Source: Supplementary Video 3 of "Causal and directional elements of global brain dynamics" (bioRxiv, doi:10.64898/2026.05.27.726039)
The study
The authors film spontaneous activity across the dorsal cortex of awake, head-fixed mice through the intact cleared skull, extract repeated spatiotemporal patterns ("elements"), and stimulate chosen sites with light while imaging.

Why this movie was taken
Each element has an early-active region ("source") and a late-active region ("sink"). Top row: source stimulation; bottom row: sink stimulation. Columns: AL (anterolateral), AS (active sensory), MS (medial somatomotor), MA (medial associative), V (visual). Excitatory (CaMKIIα) neurons express the calcium sensor GCaMP8m and the red-shifted channelrhodopsin frChRmine; for MA source experiments, Methods describe ChRmine3.0 injected locally in prelimbic cortex. Stimulus: 6 ms, 577 nm, 0.6 mm² spot. Colour shows the fluorescence change, brighter presumably higher (no colour bar). Black lines: Allen atlas outlines. Blue wavy arrows: stimulated site; green arrowheads: sites the authors point out. Clock in seconds; 1/4 speed (7.8 fps), about 32 ms per frame. Opens with a title card. Averaging across trials or mice is not stated for the movie.

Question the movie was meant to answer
Where and when does cortical activity change after stimulating each site, and does this differ between the two rows?

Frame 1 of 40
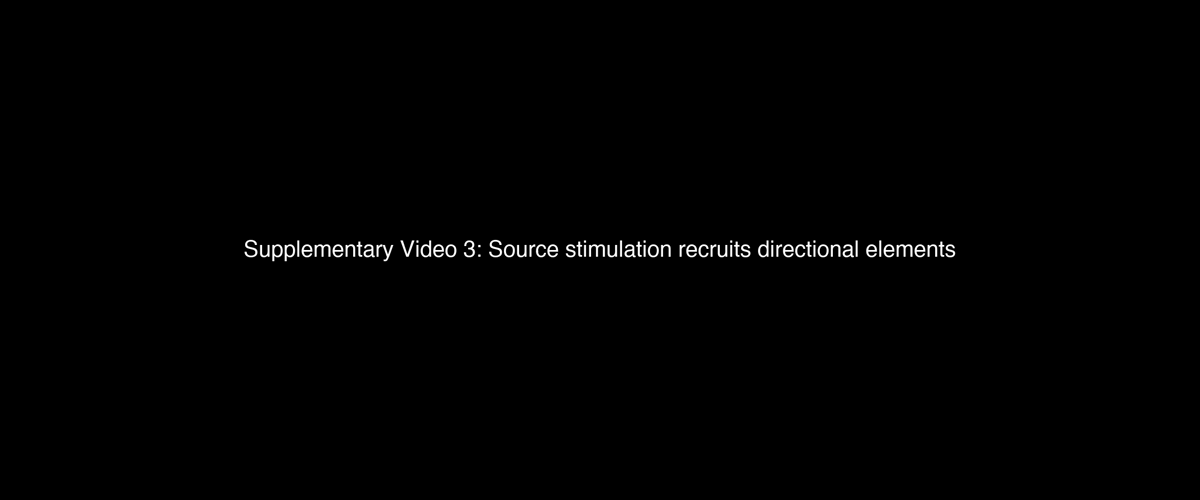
The system is the dorsal cortex of an awake mouse, a sheet of sensory, motor and association areas whose excitatory pyramidal neurons excite local neighbours and send long-range axons to other areas and across the callosum, while local inhibitory neurons and thalamic loops limit and shape the spread. From other work, this network is active even without a task, and its spontaneous activity recurs in structured patterns. Here the CaMKIIα neurons carry both a light-gated channel, which depolarises them during a 6 ms pulse, and GCaMP8m, which reports the calcium entering as they fire. Widefield signal pools somata, dendrites and axons over many cells, and calcium outlasts spikes, so it gives population activity rather than exact spike timing.

The experiment asks whether driving an element's early-active source carries activity on to its sink, and whether driving the sink carries it back. Symmetric coupling should give similar spread both ways; directed pathways, or areas differing in excitability, should give unequal spread.

No cortex is visible yet, so its resting state cannot be judged. The title card says source stimulation "recruits directional elements", which is the authors' conclusion and still has to be tested against the source and sink rows.

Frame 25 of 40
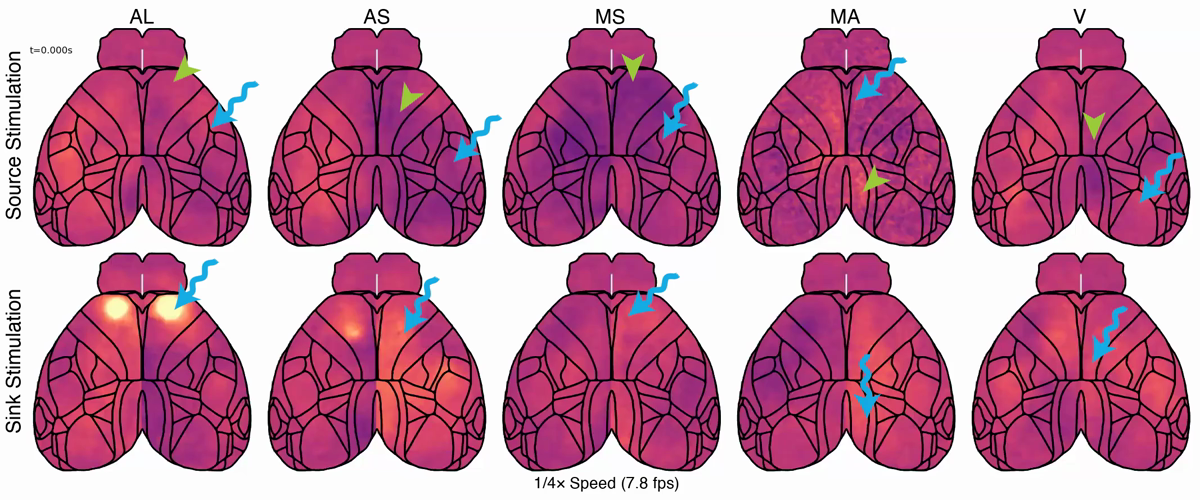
At the clock's zero, the cortex is not silent. Stimulation meets a network already in different states, with MS source low across motor and limb somatosensory areas of both hemispheres, AS sink higher across much of the stimulated hemisphere and AL sink lower there. Ongoing activity could explain this and would affect how far an evoked volley spreads. However, the one-sided offsets in AS and AL sinks stop abruptly at the midline with little gradient on either side, so processing the two hemispheres separately may contribute.

None of the source sites has a clear focal response yet, nor do their pointed-out targets. In the sink row, AL already has two intense, compact frontal foci, one at the stimulated site and one at its mirror position; AS has a weaker focus in the opposite frontal cortex. Pyramidal neurons driven by the pulse could excite their counterparts through callosal axons within one 32 ms frame. However, the AS focus lacks an equally clear partner at the stimulated site, and without earlier frames spontaneous activity, stimulus light or panel timing cannot be excluded. Directionality therefore remains untested.

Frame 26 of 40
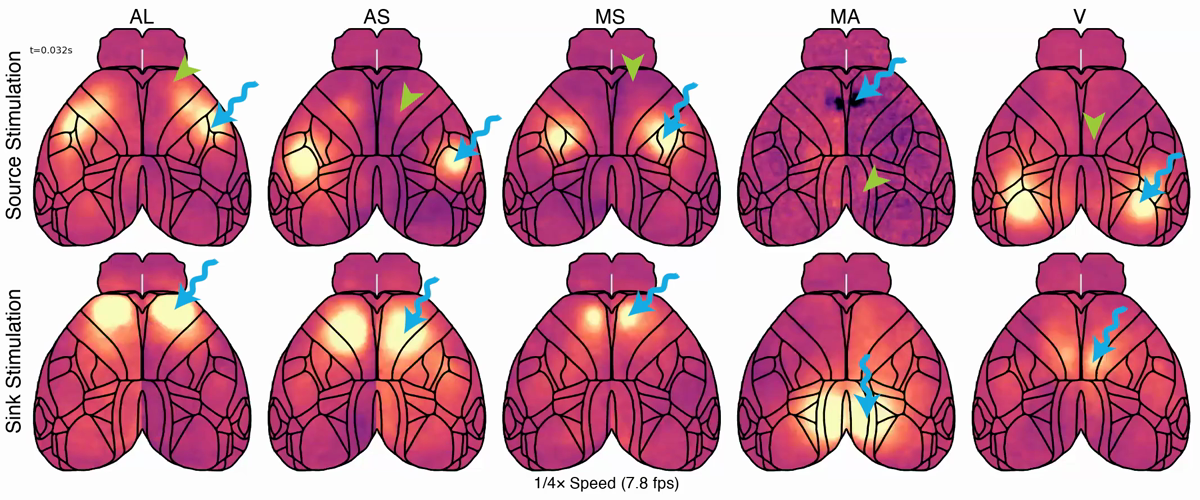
Pyramidal neurons at most stimulated sites have now fired together, and within one 32 ms frame calcium rises at matching sites in both hemispheres: mouth/limb somatosensory and adjacent motor cortex for AL source, barrel for AS, limb somatosensory for MS and visual for V. The AL and AS sinks enlarge, frontal foci appear in MS sink, medial posterior cortex responds strongly in MA sink, and V sink rises clearly but over a smaller medial zone. AS now has foci on both sides, so its earlier one-sided focus was probably an early evoked response. Fast callosal excitation could explain the pairing, but some mirror foci match or exceed the marked side, so light reaching both hemispheres remains possible.

MA source instead darkens sharply around its frontal site, on both sides of the midline. GCaMP clears calcium slowly, so a stimulus or correction artifact is likelier than silencing.

Pointed-out targets are not yet strongly active, though AS source already shows a faint frontal motor rise at its target and a clearer one opposite. This is mainly local and mirrored recruitment; directionality remains open.

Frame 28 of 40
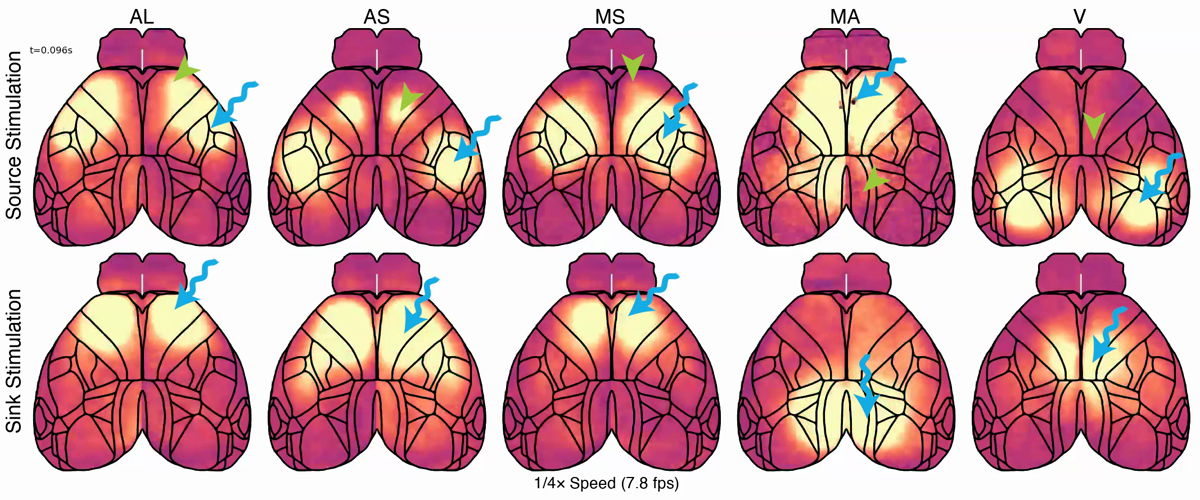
Source-driven activity now begins to reach distant areas. In AS, barrel cortex stays active while a separate frontal motor focus becomes strong in each hemisphere by 0.064 s, somewhat stronger opposite the marked side. The less active cortex between them favours long-range axons over continuous local spread; a barrel-to-motor projection, and frontal activity on stimulating sensory cortex, are known from other work (PMC11469677). This makes the earlier faint frontal rise the likely start of that response. AL source instead expands continuously into frontal motor cortex toward its target. MS source spreads into adjacent motor cortex, and its target rises only as the far end of that gradient; the V target remains weak.

In MA source, the dark site gives way to broad frontal calcium within one frame, leaving only small dark specks beside the midline, which supports an artifact; retrosplenial cortex then rises mainly opposite the marked target.

Sink responses mostly enlarge around their origins. AS sink reaches anterior somatosensory cortex and grades down into barrel cortex without a distinct barrel focus, and MA sink raises frontal cortex only modestly. This is early evidence for directed coupling in AS and possibly MA, though display saturation and unequal drive limit comparison.

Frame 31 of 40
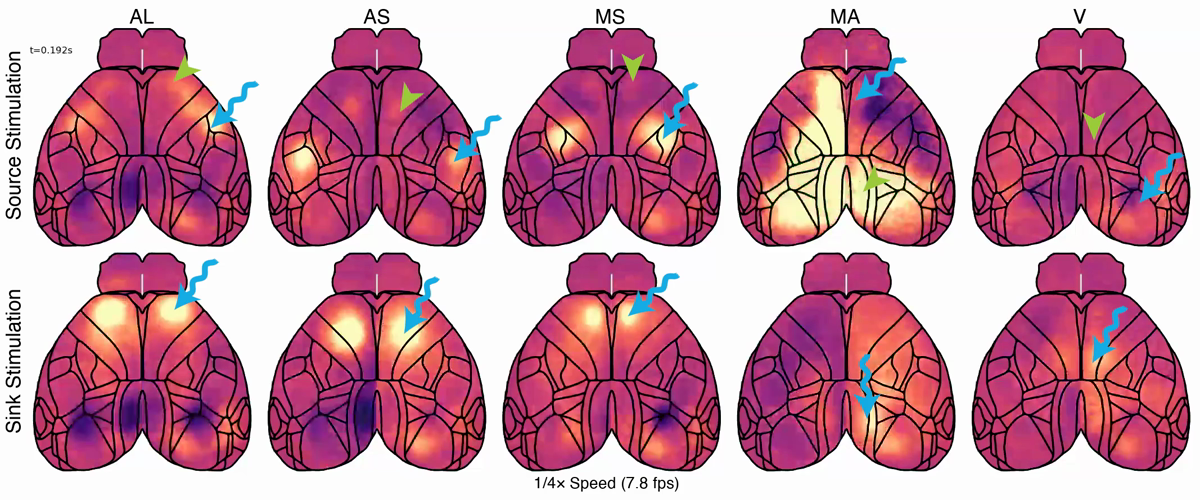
The evoked volleys are now ending in most areas, probably as feedback inhibition stops firing and GCaMP8m calcium clears. V source falls sharply by 0.160 s and is close to baseline by 0.192 s without clearly recruiting its target. In AS source, the frontal motor foci fade while barrel cortex stays active, consistent with a brief relay. AL source shrinks toward its origin. As MS source shrinks, its adjacent motor cortex empties first and a weak medial frontal patch remains near the target at 0.160 s, with a fainter mirror partner. This suggests a small separate frontal recruitment that the earlier spread had hidden.

MA source keeps propagating: opposite retrosplenial cortex stays strongly active, and at 0.160 s visual cortex of both hemispheres and the marked target become active together, while lateral frontal and somatosensory cortex on the stimulated side falls below baseline. MA sink fades without comparable frontal recruitment. This strengthens the directional reading for MA, although its different opsin and injection could also give stronger drive.

A small posterior visual rise accompanies several unrelated stimulations at about 0.13–0.16 s, mostly in the stimulated hemisphere, and may be the mouse seeing the flash. Repeated posterior and retrosplenial dips could reflect network-wide suppression or signal correction.

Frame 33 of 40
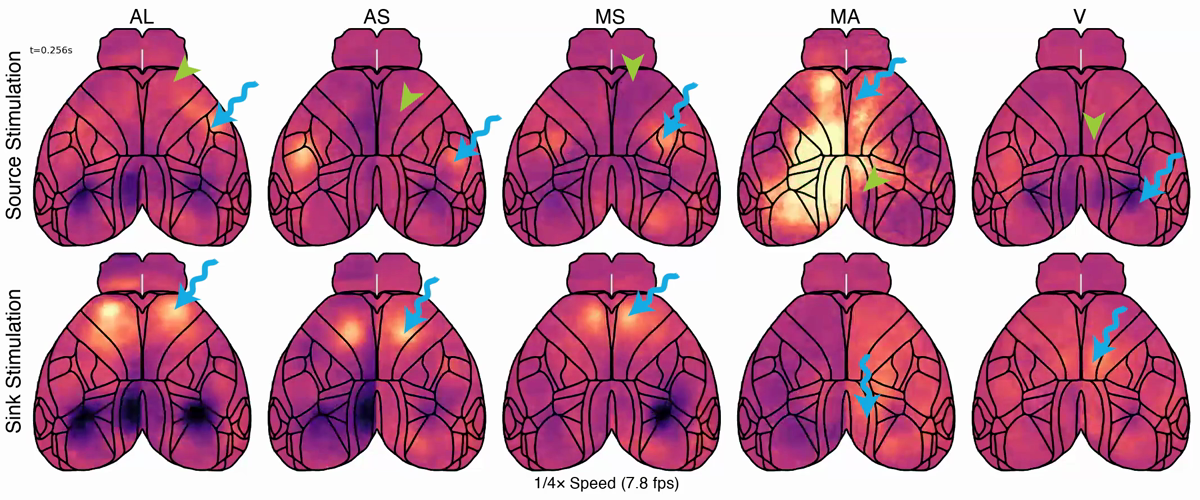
Most evoked volleys are now decaying where they began, with little sign of further relay. AL source and MS source fall toward baseline. In AS source the frontal motor foci are essentially gone, while barrel cortex opposite the marked site stays active. Frontal foci in the AL, AS and MS sinks shrink but outlast most source responses, and AS sink still shows no distinct barrel focus.

MA source is reorganising. Visual cortex of the stimulated hemisphere drops from strong activity to slightly below baseline in about 64 ms, probably because firing stopped and inhibition followed. Medial frontal cortex there rises as the lateral dip recovers, which could be callosal return or release from suppression. Opposite retrosplenial and medial cortex remain active, perhaps through recurrent excitation.

Parietal/medial visual dips deepen on both sides in AL sink and mainly on the stimulated side in MS sink, and opposite retrosplenial cortex is as low in AL and AS sinks. Shallower dips at the same posterior sites follow AL and V source, so they are not specific to frontal sink drive. Delayed suppression is plausible, but this recurrence at fixed sites leaves signal correction possible.

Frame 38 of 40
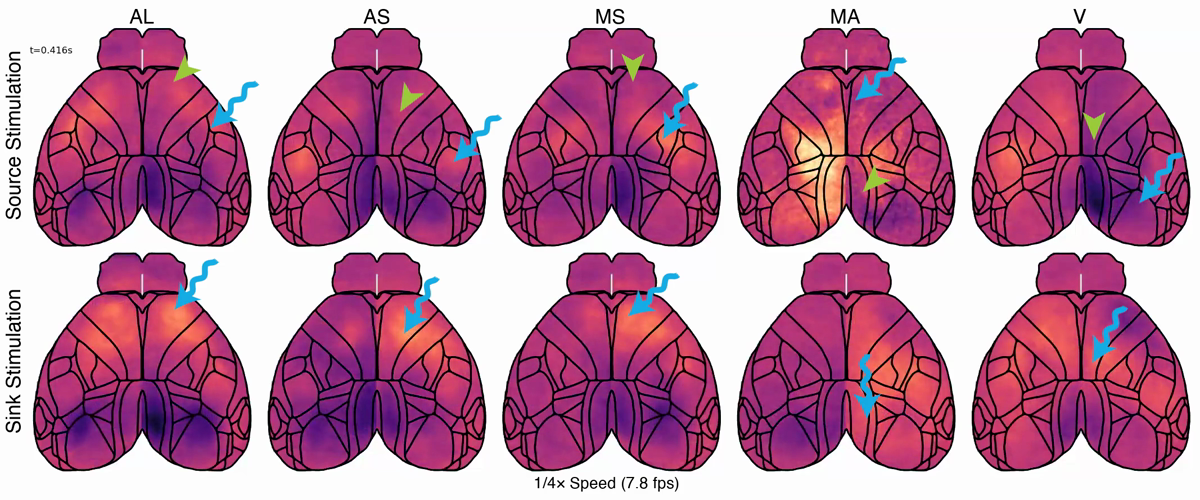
The evoked volleys have mostly ended, but several source stimulations are followed by a weak second rise in motor cortex at about 0.32–0.35 s: in the opposite hemisphere for AL, AS and V, and on the stimulated side for MS. It accompanies persistent barrel activity in AS and a late opposite barrel rise in V. Because it follows different source sites, a shared rebound, a reaction to the flash or a state change is likelier than another relay along each element. The V target meanwhile dips with neighbouring retrosplenial cortex.

MA source remains the strongest response: opposite frontal and visual cortex fade, while a medial somatosensory, parietal and retrosplenial zone stays active, probably through recurrent excitation. Around its marked target, calcium falls far below baseline from about 0.29 to 0.35 s, then largely recovers by 0.416 s. This brief trough after activation fits inhibition followed by release, though correction could exaggerate it.

In AS and MS sinks, the opposite frontal focus fades first, leaving activity nearer the stimulated site. The strongest midline dip changes sides in AL source and AL sink, so it is unlikely to be purely fixed-site correction, but shared state changes and hemodynamics remain possible.

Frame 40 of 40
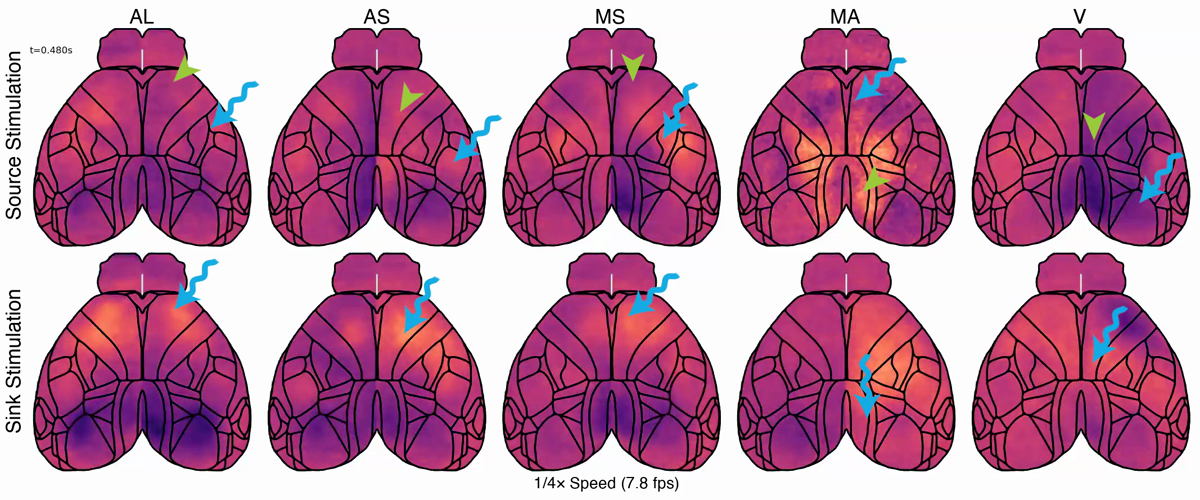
The cortex is now mostly back to low, shifting activity, except in MA source, where activity moves between hemispheres. Opposite medial somatosensory, parietal and retrosplenial cortex dims, while retrosplenial cortex at the marked target, with weaker neighbouring parietal and limb somatosensory cortex, rises, leaving a nearly symmetric pattern by 0.480 s. Callosal excitation or release from inhibition could explain this second rise at the target.

MA sink adds a small rise in somatosensory and frontal motor cortex to a stimulated hemisphere already higher than the other, with a sharp edge at the midline. More than 0.4 s after the pulse, the rise is too late for a direct relay and is probably spontaneous or state-driven; the offset may partly be processing. V source shows the reverse, with its stimulated hemisphere broadly low, including the target. In AL sink, the focus opposite the stimulated site now outlasts the marked one, while posterior dips persist.

Overall, AS source gives the clearest relay without an obvious reverse. MA source agrees, with its opsin caveat; AL spreads mainly to adjacent cortex, MS does so with only weak separate frontal recruitment, and V shows no convincing relay. Directionality is therefore supported unevenly.

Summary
Pyramidal neurons excite neighbours, other areas and the opposite hemisphere, while inhibition and thalamic loops probably limit the spread. GCaMP8m reports their pooled calcium. At 0 s the cortex was already uneven, with frontal foci in the AL and AS sinks. By 0.032 s most stimulations had produced foci in both hemispheres, through callosal axons or light reaching both sides. By 0.064–0.096 s AS source activity had appeared in frontal motor cortex with less active cortex between, as expected for long-range axons (PMC11469677), whereas AL and MS source activity spread into adjacent cortex; MS left a weak separate frontal patch at 0.160 s. V source responses were near baseline by 0.192 s. MA source showed a brief frontal dark spot, probably an artifact, then frontal calcium; by 0.160–0.192 s retrosplenial and visual cortex were strongly active. A weak second motor rise followed AL, AS, MS and V source at about 0.32–0.35 s. Most responses faded by 0.416 s, probably through inhibition and calcium clearance. MA source activity dipped near its target at about 0.29–0.35 s, then became nearly symmetric by 0.480 s.

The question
The movie answers this partly. Activity rises first at or near most stimulated sites and their mirror positions (frame 26), and its later spread differs between rows. AS source recruits frontal motor cortex separately (frames 27–28), without a distinct barrel response to sink stimulation. MA source reaches posterior cortex, including its target (frames 30–31), while MA sink raises frontal cortex only modestly; its different opsin and local injection weaken that comparison. AL source spreads continuously toward its target, MS source spreads locally with weak separate activity near its target (frame 30), and V source shows no convincing relay. Display saturation, unequal drive, bilateral foci, offsets that stop abruptly at the midline, unknown averaging and differing starting states prevent a general conclusion that sources propagate and sinks do not.

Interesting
1. MA source strongly activates the hemisphere opposite its marked site, while lateral frontal cortex on the marked side falls below baseline (frame 31); medial activity is nearly symmetric by frame 40. This could reflect callosal exchange with local inhibition. Confidence is moderate for the pattern, low for the cause. Silencing the opposite hemisphere or callosal axons, with opsin-free controls, would test it.

2. Visual cortex loses nearly all its response by 0.192 s after V source stimulation, and its parietal and medial border then dips below baseline, while barrel cortex opposite AS source is still strongly active at 0.192 s and clearly raised at 0.352 s (frames 31–36). Areas may differ in inhibition or recurrent excitation. Confidence is moderate, because drive is unmatched. Matching evoked spiking with electrodes and recording inhibitory neurons would test it.

3. Parietal and medial visual cortex darkens as AL and MS sink foci fade (frames 31–33), persisting in AL sink to frame 40. A brief rise at the same places precedes it at about 0.13 s, and shallower dips follow AL and V source, so suppression after a flash response or a shared network effect fits at least as well as frontal inhibition of posterior cortex; hemodynamics or signal correction could also contribute. Confidence in suppression is low. Posterior spike recordings, masked or off-target flashes and calcium-independent imaging would separate these.

